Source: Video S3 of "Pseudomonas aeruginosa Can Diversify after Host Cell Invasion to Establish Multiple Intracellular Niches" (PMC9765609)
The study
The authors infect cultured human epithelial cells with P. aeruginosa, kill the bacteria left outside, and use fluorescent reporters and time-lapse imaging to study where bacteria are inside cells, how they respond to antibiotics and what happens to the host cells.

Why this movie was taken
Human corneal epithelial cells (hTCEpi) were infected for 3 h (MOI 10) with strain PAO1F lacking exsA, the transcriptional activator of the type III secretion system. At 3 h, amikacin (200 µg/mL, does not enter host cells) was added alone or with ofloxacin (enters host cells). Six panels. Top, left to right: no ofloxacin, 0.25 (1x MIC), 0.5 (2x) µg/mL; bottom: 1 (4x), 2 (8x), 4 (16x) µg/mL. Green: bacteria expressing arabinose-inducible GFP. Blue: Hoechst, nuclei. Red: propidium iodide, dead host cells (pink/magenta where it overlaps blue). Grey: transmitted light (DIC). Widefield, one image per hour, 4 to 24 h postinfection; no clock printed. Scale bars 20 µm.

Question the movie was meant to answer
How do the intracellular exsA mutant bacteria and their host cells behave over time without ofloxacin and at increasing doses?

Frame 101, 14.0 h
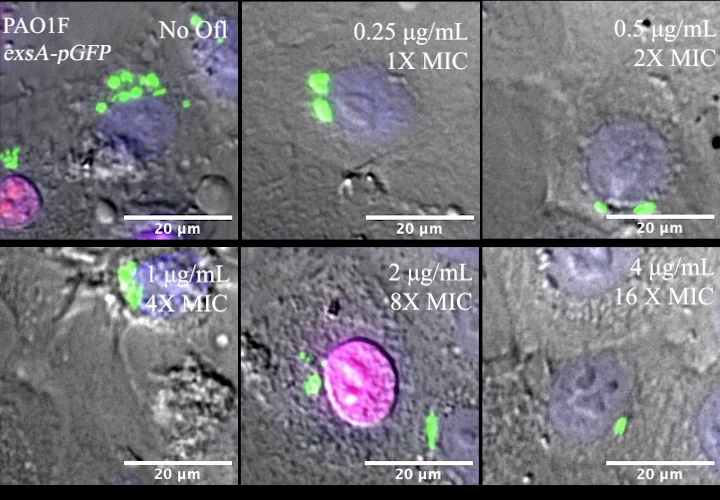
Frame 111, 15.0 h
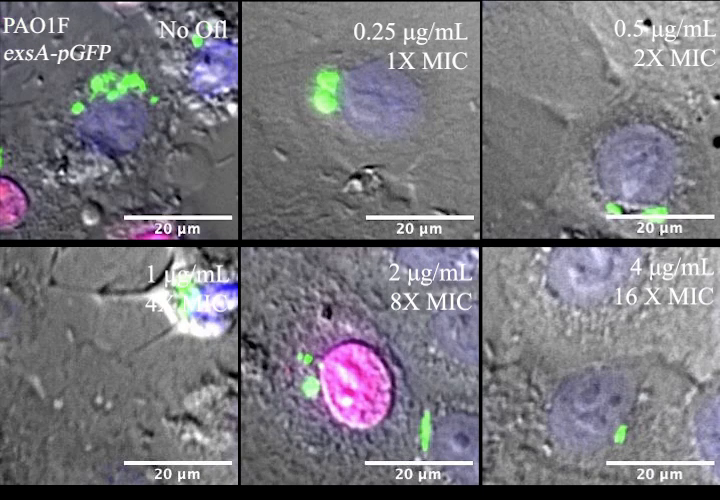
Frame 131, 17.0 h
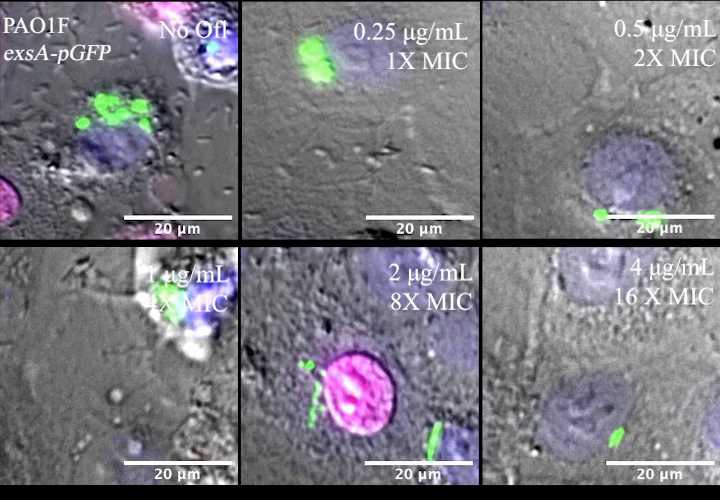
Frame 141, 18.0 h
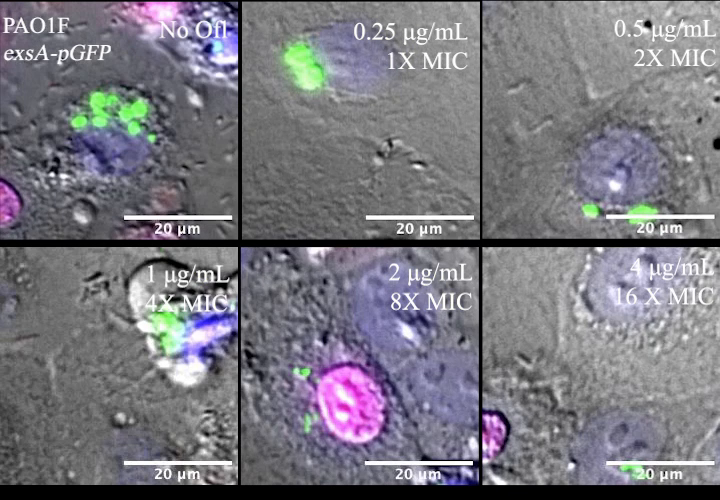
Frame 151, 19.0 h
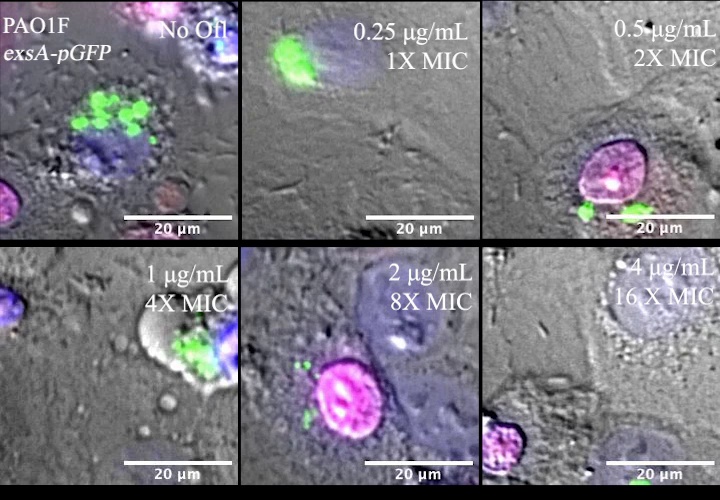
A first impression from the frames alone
Compact bacterial focus rounds up, then unpacks into a beaded string only after its host cell ruptures. Seen: at 13 h the cell excludes propidium iodide and holds two compact foci. At 14 h the nucleus is propidium iodide-positive and shrunken, the upper focus has broken into specks, and the lower one looks rounder. The lower focus loosens by 16 h, is a thin beaded string about 8 µm long by 17 h, and is mostly gone by 18 h, leaving a short segment. Inference: a coiled filament or packed chain of ofloxacin-stalled bacteria may have been held folded by a vacuole and released when it failed; later signal loss could be amikacin entry and lysis. The delay of 2-3 h between host rupture and unpacking suggests vacuole and plasma membrane do not fail together. At 2x MIC the foci stay compact after host death, so release is not automatic.

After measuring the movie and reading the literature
A bacterial clump unravels after its cell dies
In one dead human cell a tight clump of bacteria loosened into a thin string two to three hours after the cell died, and a clump in another cell opened within the hour of death, but most clumps in dead cells stayed tight.

P. aeruginosa lacking ExsA cannot switch on type III secretion and remains in vacuoles. The first reader saw a compact cluster at 8x MIC turn into a string only after its host died. For that cluster the order is right. Its span stays within 3.6-4.6 um from 9 to 15 h, while propidium enters the nucleus between 13 and 14 h; it is 6.6 um at 16 h, a thin 8.6 um line at 17 h and a 3.7 um remnant at 18 h. Clipped green signal stays between 14.5k and 21k to 17 h and then drops about 70%.

The wider claim shrinks once counted. Delayed unravelling is one focus of five followed through death in this movie. A no-ofloxacin cell supports opening linked to death: its round focus becomes an open cluster with rod-like parts in the first propidium-positive image, but it is cut by the crop edge and cannot be followed. The 2x foci stay compact. In Video S2, none of four usable dead cells shows opening, though S2 uses wild type and a different reporter. Opening was thus seen in two of seven usable dead cells.

Two measurements go against 'only after death'. The upper 8x focus is already two pieces at 11 h in a live host and one body at 12 h, and an S2 focus changes from a 3.9 um arc to a 2.1 um dot in a live cell. Foci therefore move between compact and extended without death, by rearrangement or by tilt. Against tilt from collapse, the dead nucleus keeps a steady area from 14 to 17 h. The string's upper half is pale beside a bright rim, so its length may be overestimated.

What is seen is one loosening after death and one at death. That a vacuole membrane failed, that death caused it, and that later green loss is killing are untested; no membrane is labelled and images are hourly, widefield. A drug-induced filament is less likely because opening occurs without ofloxacin.

The source paper prints these cells at 6 and 12 h only, plots death without bacterial shape, and its other exsA images are early. The nearest paper, with the same mutant and dyes, already reports GFP giving way to propidium hours after host death; another reports antibiotic entry on permeabilization. Persistence of organelles in lysed cells is also known. What remains is a small lead on when individual vacuoles open in a dead cell, to be tested with a membrane reporter every few minutes.

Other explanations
1. Reorientation or plane change of an unchanged chain or cluster, by corpse collapse or by ordinary hour-to-hour movement (about 25%). For: nuclear collapse at 14 h; foci in live cells change between compact and extended. Against: nuclear area is steady at 14-17 h (7908, 8111, 8038, 7789 px) and the upper dots stay sharp while the lower focus strings out.

2. Coiled filament or chain stalled by ofloxacin, released by a burst vacuole (about 15%). For: a spindle-shaped body of about 8-9 um in a live 8x neighbour. Against: opening without ofloxacin.

3. Display, DIC rim and chroma effects (about 10%). For: the string's upper half is pale and next to a bright rim; GFP is clipped. Against: green excess over red and blue runs along the line.

4. Bacterial lysis in place (about 5%): explains the loss at 18 h, not the lengthening before it.

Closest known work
Nearest: PMC10597407 (opened, passages). Same cell line, exsA mutant, arabinose GFP, propidium and hourly imaging; most invaded cells die, and hours after host death propidium in bacterial bodies replaces GFP. So post-death green loss is known. Left as new: one cluster loosening 2-3 h after death and one in the hour of death. Its Movie S1 was not viewed and may already show this.

PMC8853526 (opened, passages): permeabilization lets in antibiotic and stops motility and replication; bacteria there are already cytosolic.
PMC12339937 (opened, passages): vacuolar release helped by T3SS-on bacteria, with death several hours AFTER release; order reversed here.
PMC10611922 (opened, passages): organelles, including LAMP-1 lysosomes, are retained in pyroptotic corpses over 3 h; no bacteria in vacuoles.
PMC5353685 (abstract only): chlamydial inclusion rupture precedes host lysis.
PMC7416114, PMC10653807 (abstracts only): vacuole breakage by enterobacteria and around Legionella.

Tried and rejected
Same shape measurement on controls. Larger 2x focus: 6.4 um at 18 h alive and 6.4 um at 19 h dead, no string, but it lies under the scale bar. Smaller 2x focus: 4.2 -> 4.3 um, though area rises 7.7 -> 10.2 um2 at death. S2 8x: 2.1 um at 17 h, 2.4-2.7 um after death. S2 4x: 4.6 -> 4.5 um at death, then dims. S2 1x: stays lumpy and shrinks; two foci merge in the mask, so its span is unreliable. S2 16x: the mask loses it after 15 h, so compactness there is by eye, with weak propidium.

Growth of span in live cells: the 1x focus reaches 8.0 um by enlargement (area 33 um2), so span alone is not unravelling; thinning with it is what marks the 8x string.
Propidium staining of the lower 8x focus: red and blue rise together, so no clear signal.
Vacuole swelling before opening: area 9.6-10.3 um2 at 13-15 h, not shown.
Loss of the neighbour's spindle at 18 h: looks like displacement of that cell.
No-ofloxacin upper-right cell: not interpretable.
No dose effect can be tested.

